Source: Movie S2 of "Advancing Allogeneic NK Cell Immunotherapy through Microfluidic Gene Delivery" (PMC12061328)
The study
The authors build a PDMS-glass microfluidic chip, the Y-hydroporator, intended to use fluid forces to open the membrane of human primary NK cells (expanded from donor blood) so that cargo such as mRNA or Cas9 can enter. Cells and cargo enter through a core inlet, with cell-free sheath fluid on either side, and meet a junction. Junction angles from 160° to 220° were compared.

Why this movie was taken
It belongs to the comparison of junction angles, and the text cites it for the 220° design. The angle is not printed, but the visible tilt of the side channels fits. It is a single greyscale transmitted-light view with no fluorescent marker; dark lines are channel walls. The label reads Re=302 (Reynolds number, a measure of flow conditions), 580,000 fps, so about 1.7 µs per recorded frame. The movie is played back greatly slowed, with many repeated frames. No clock or scale bar is visible in the frames supplied.

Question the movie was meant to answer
How does a cell move, and does its shape change, as it passes through a junction of this angle?

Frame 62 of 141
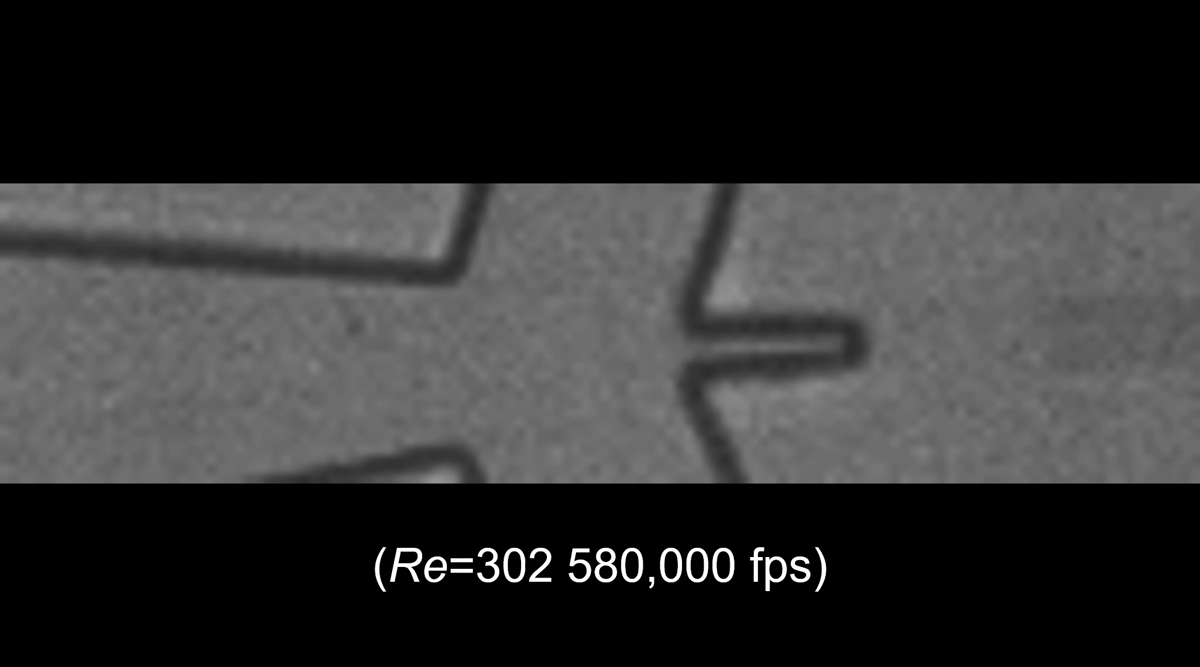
The system is a human primary NK cell carried in suspension through a forked junction, where fluid forces are meant to load it with mRNA or Cas9. NK cells are hard to engineer: in other work viral transduction is often inefficient (PMC4801851), and electroporation raises viability concerns in primary cells (PMC8336510). Here the core stream, flanked by cell-free sheath fluid, would probably bring a cell down the tapering inlet toward the opposing wall. The flow must then split into two side channels, which lean forward, away from the inlet, as fits the 220° printed on the movie's title card. Facing the inlet is a narrow blind recess, probably where the dividing flow stagnates. In an earlier T-junction device a cavity there promoted recirculating flow and reduced clogging (PMC8336510).

A cell arriving there should decelerate abruptly. In related hydroporation devices, extensional flow at the stagnation point stretches the cell and opens its membrane to cargo (PMC8336510). The title card, however, announces no hydrodynamic elongation near the stagnation point at this angle, so the test is whether that stretch is weak or absent. Without a fluorescent marker, the movie cannot show pores or cargo uptake.

At present no cell is recognisable, so this is an empty-channel baseline and says nothing yet about cell shape. A faint dark speck in the inlet could be an approaching cell, but only movement in later frames could distinguish it from debris or noise.

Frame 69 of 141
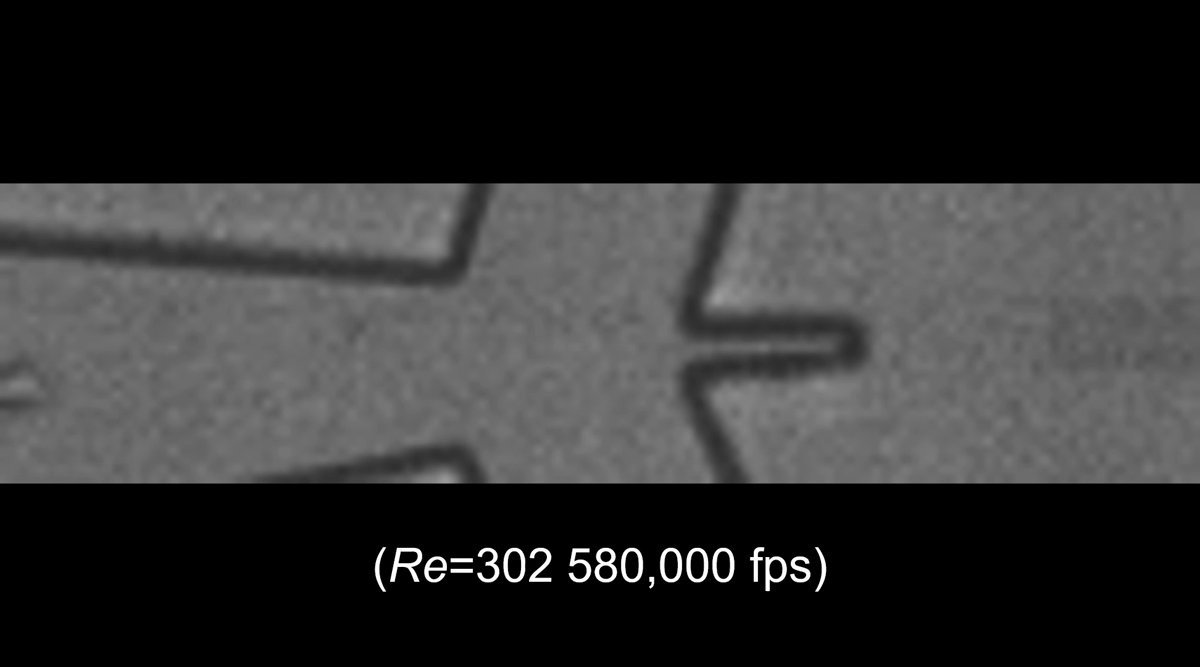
An NK cell is probably now being carried into view along the tapering inlet: a dark-rimmed body with a bright interior has appeared at the upstream end, where there was only fluid before. That contrast fits a rounded cell refracting transmitted light, though a small cluster or debris is not yet excluded. It lies close to the inlet's midline, well away from the walls, as expected if sheath fluid confines cells to the core stream.

Only its leading end is visible, so its shape and speed cannot yet be judged. The narrowing inlet should accelerate the fluid and might already draw the cell out slightly along the flow. Any such strain should be mild compared with the abrupt braking expected at the opposing wall, so the membrane and cortex have probably not yet met their main load. The junction itself remains empty.

The speck noted earlier has kept its place while the stream moves, so it is probably a mark fixed to the chip or optics and not something carried by the flow.

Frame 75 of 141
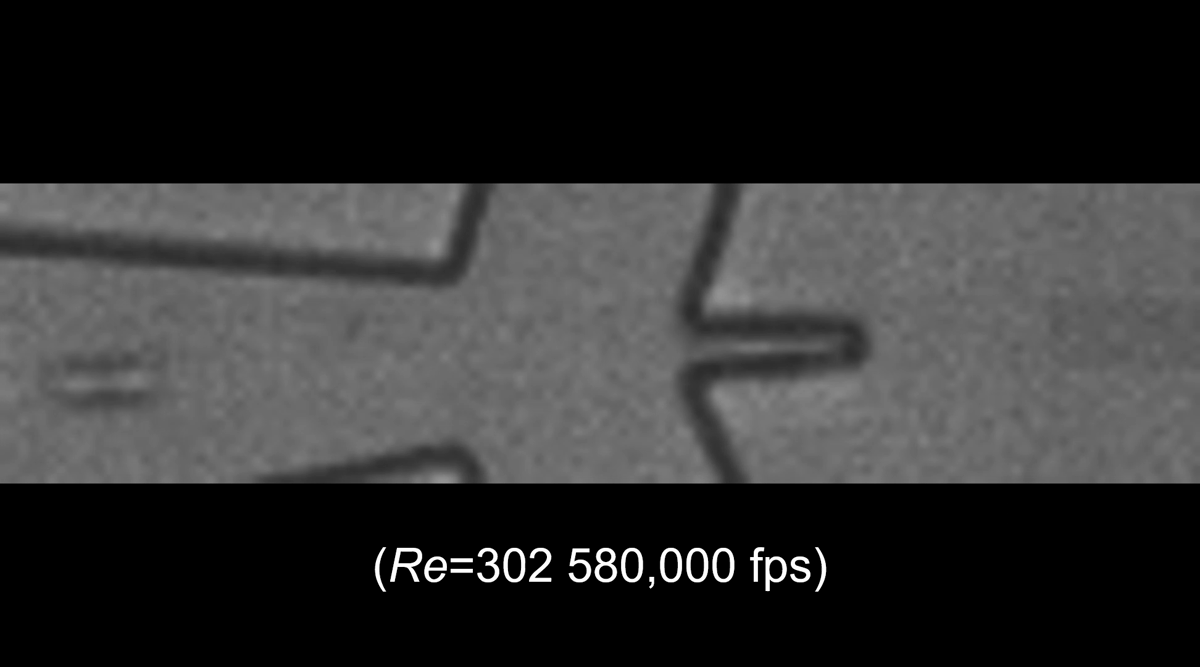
The NK cell is now entirely inside the inlet and rides the core stream downstream. Its leading end has advanced by about one body length while the cell stays near the inlet's midline, well clear of the visible wall. That supports the sheath flow holding it central, on a path toward the stagnation region at the opposing wall rather than into one side channel.

The cell appears roughly twice as long as it is wide, aligned with the flow. Fluid accelerating through the taper could draw a soft cell out this way, straining its membrane and actin cortex. However, its flanks are crisp while its front and rear fade, so motion during the exposure may account for much of the length. Two cells in tandem also remain possible, because the bright interior is uneven.

This elongation is therefore not yet evidence of membrane opening. A change of shape as the cell brakes in the still-empty junction would be a stronger test.

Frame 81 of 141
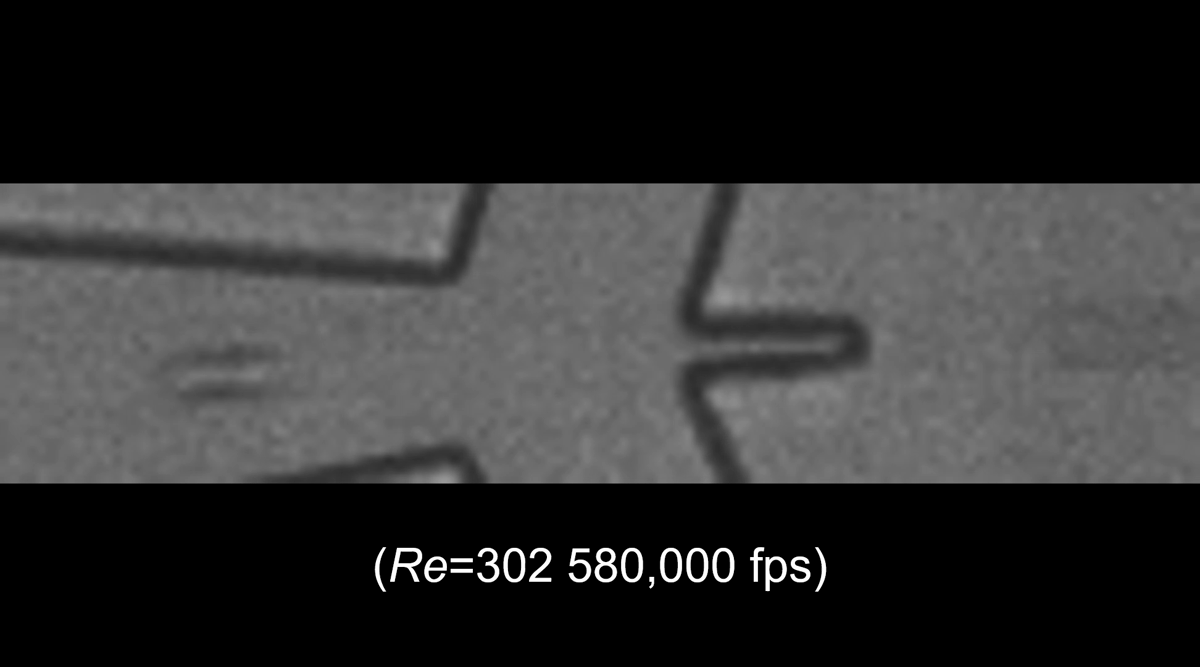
The sheath-focused stream is still carrying the NK cell along the inlet's core. Its centre has advanced by nearly one visible length, close to twice its own width, and its slight drift follows the tilt of the channel axis toward the recess. That strengthens the case for a near-central arrival, where the dividing flow should brake it most, rather than an early turn into one side channel.

The cell is neither measurably longer nor narrower than before, although its outline is fainter. A cell holds its volume over microseconds, so real stretching should lengthen and narrow it together. A roughly round cell smeared over about half of each recording interval would already look this long, so the elongated outline is no evidence of strain in the cortex. Mild strain in the narrowing flow cannot be excluded. The more continuous bright interior slightly weakens the two-cell alternative.

The main load on membrane and cortex should still lie ahead, since the cell has not reached the junction.

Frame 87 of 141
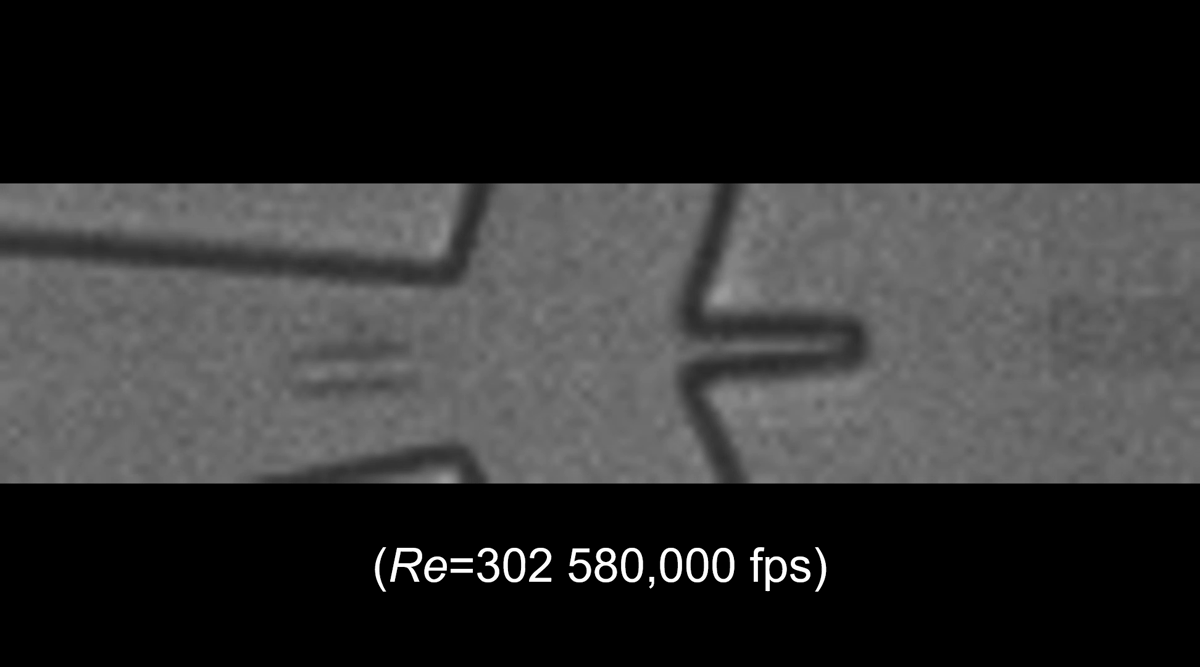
The core stream has carried the NK cell almost to the mouth of the inlet, its leading end just short of the corners where the side channels open. It advanced by roughly one visible length, about as far as in the previous step, and remains far from both walls, so any force on it still comes from the fluid rather than wall contact. Its centre lies on the inlet's midline. Because the whole channel is tilted in the view, that midline leads almost exactly to the recess mouth, so the cell shows no offset that would favour either branch.

Its length is unchanged, and its two dark flanks are as far apart as two steps earlier, within the scatter of the measurement. Narrowing is what I asked for as a sign of real stretch, and it has not appeared, so the accelerating flow has not measurably strained the cell in the inlet. The cell has not yet met the dividing flow, and its braking and main deformation remain untested.

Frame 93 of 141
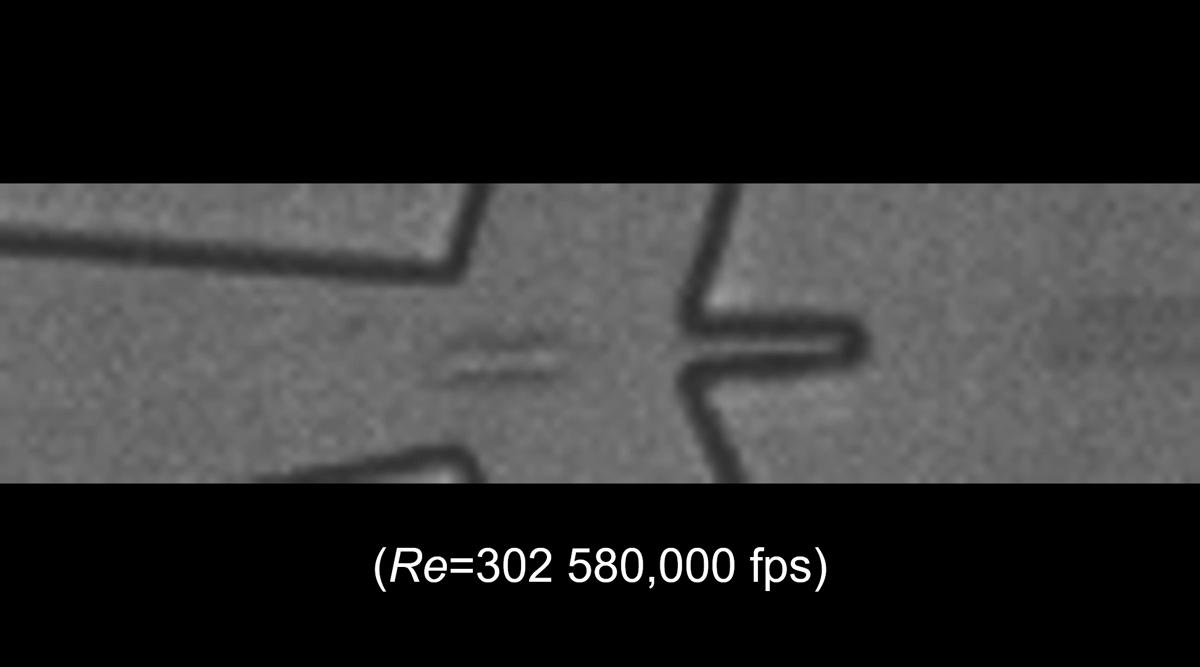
The NK cell is now crossing from the inlet into the junction, where the core stream starts to give way to the dividing flow. More than half of it lies past the corners of the side channels, its front about one visible length short of the opposing wall. It is still touching nothing, so any load on the membrane and cortex still comes from the fluid.

The cell has moved about a fifth farther than in the previous step, so it is still speeding up at the end of the taper and braking has not begun. It keeps its elongated outline, with the flanks no closer together. Faster travel during the exposure explains that length without any stretch of the cell.

The cell is still on the line of the inlet's midline, which runs to the recess mouth, so a central arrival is expected. Neither flattening nor turning toward a side channel is visible yet.

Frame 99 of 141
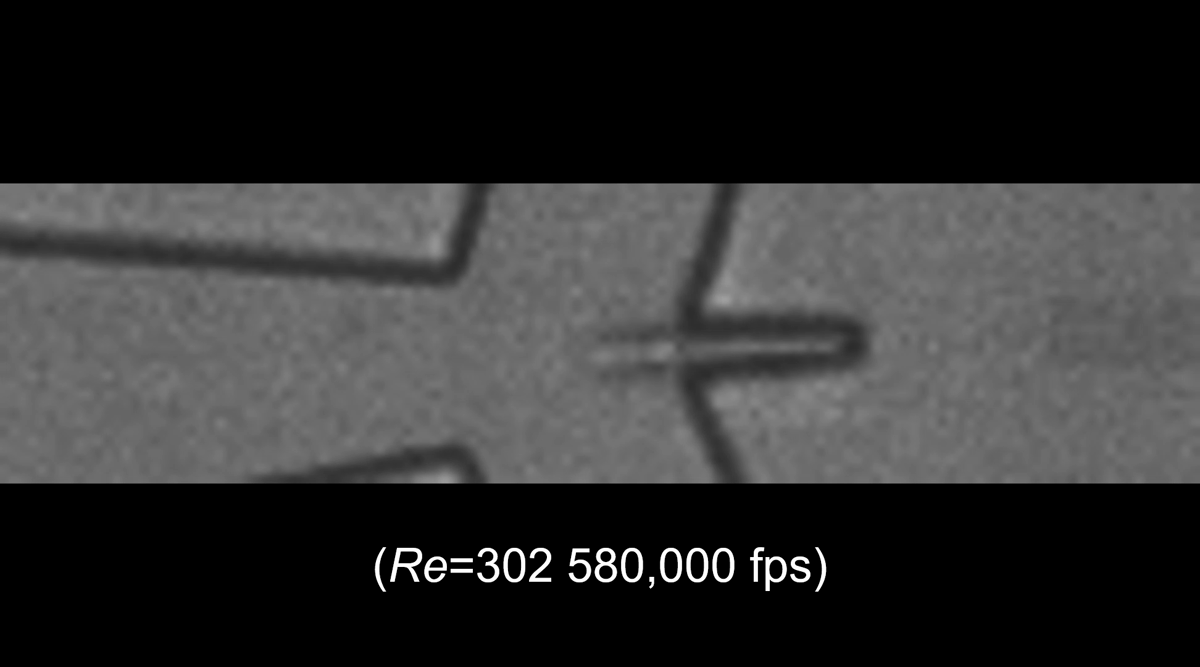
The dividing flow has delivered the NK cell to the mouth of the recess, where fluid braking, and now possibly wall contact, can load its membrane and cortex. The cell remains nearly centred and has not turned into either branch, so the sheath-focused path held across the junction.

Its rear has advanced more than its visible front, leaving an outline perhaps a quarter to a third shorter. This is the first hint of the expected change: the front may be slowing while the rear catches up, compressing the cell along its path. But the front meets the dark wall edges, and its tip may be hidden at or inside the mouth. Reduced motion smear would shorten the outline too.

The rear flanks sit slightly farther apart than the front ones, but there is no clear widening toward the side channels. The cell is therefore not yet visibly stretched across the stagnation region, and whether it enters the recess or rebounds is unresolved.

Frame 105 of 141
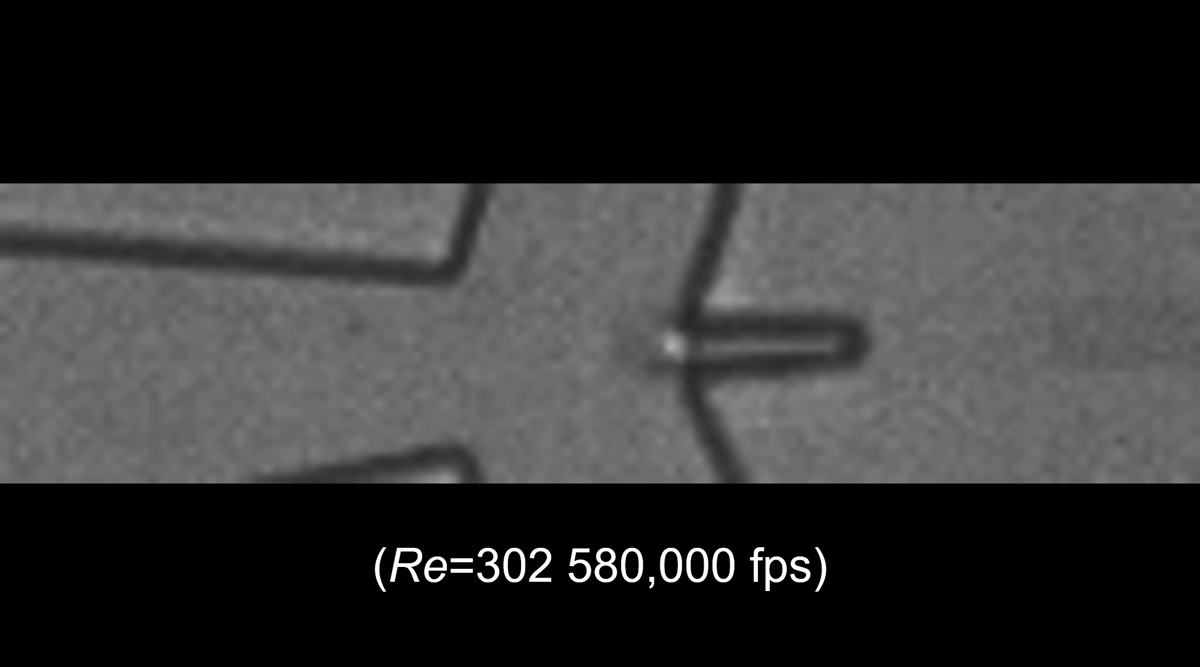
The NK cell is now being braked at the recess mouth, the stage at which its membrane and actin cortex probably meet their heaviest load so far. Its rear has moved in by much less than the roughly one cell length of earlier steps, and no cell body has clearly appeared deeper in the recess. The streaked interior has condensed into one compact bright spot on the recess axis, as expected if motion smear has fallen. This supports the braking I only suspected before and further weakens the two-cell alternative.

The visible outline is shorter again, with a faint dark rear and one clearer flank. Compression against the stagnating fluid or the wall could do this, but so could lost smear or a front hidden by the wall edges. At constant volume, a squeezed cell should bulge sideways or in depth; no clear sideways widening shows. The cell has not yet committed to either branch.

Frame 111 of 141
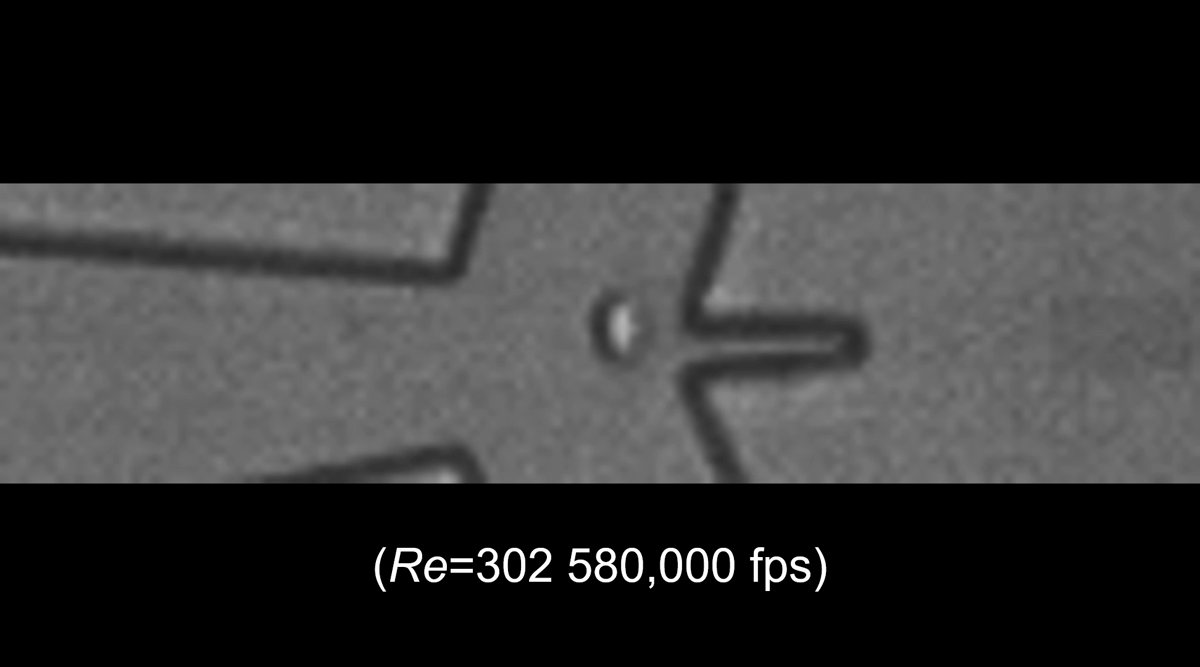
The NK cell has come back off the recess mouth by about half its width and now sits with half a body length of clear fluid between it and the wall. It is somewhat wider across the inlet axis than along it, about 1.2 to 1.3 to 1. This is the first outline drawn out toward the side channels, as compression along the path with stretch across it would produce, but the effect is mild. The cell is also starting to move sideways, which would blur its outline in the same direction. It may therefore be nearly round, in keeping with the title card's claim of no elongation. Pores or cargo entry remain unseen.

Moving against the incoming stream requires elastic rebound or local backflow. Recirculating vortices have been described in a T-junction with a similar cavity (PMC8336510). In simulations at Re 120, rigid particles entering near the mid-plane of a cross-slot oscillate before leaving (PMC10372015), so elastic recoil is not needed. A second cell is unlikely, since none was following in the inlet.

The recess is empty, so the cell did not lodge there. Having arrived centred, the cell is now displaced toward one branch by about a third of its length, without commitment to it.

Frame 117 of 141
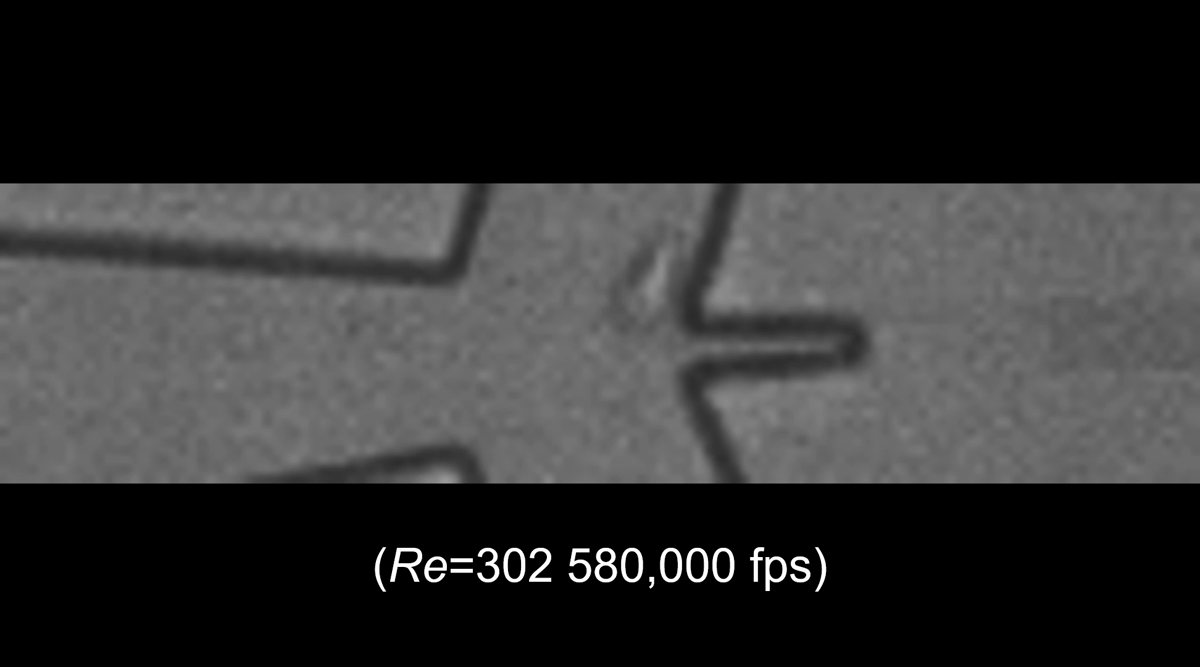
The dividing flow is now sweeping the NK cell into one branch, the one toward which it was displaced after braking, so its pause near the stagnation region is ending. A body placed off the dividing line should be carried away at a growing rate, and its sideways step has indeed grown. Because the cell came down the inlet centred, the displacement that decided its exit arose at the stagnation region and not from an off-centre approach. The cell has also moved forward again, close to the opposing wall beside the recess mouth. Its upstream excursion was therefore brief, which fits either a rebound or a turn in a local recirculation.

The cell is now drawn out obliquely, roughly parallel to that wall. Extension along the outlet, plus shear beside the wall, could be stretching membrane and cortex in this direction. However, its long axis also lies along its direction of travel and its rims are faint and streaked, so motion smear may explain much of the length. Real stretch is not established. Wall contact is not clear. No fragments are recognisable, but the blurred outline cannot establish whether the membrane is intact.

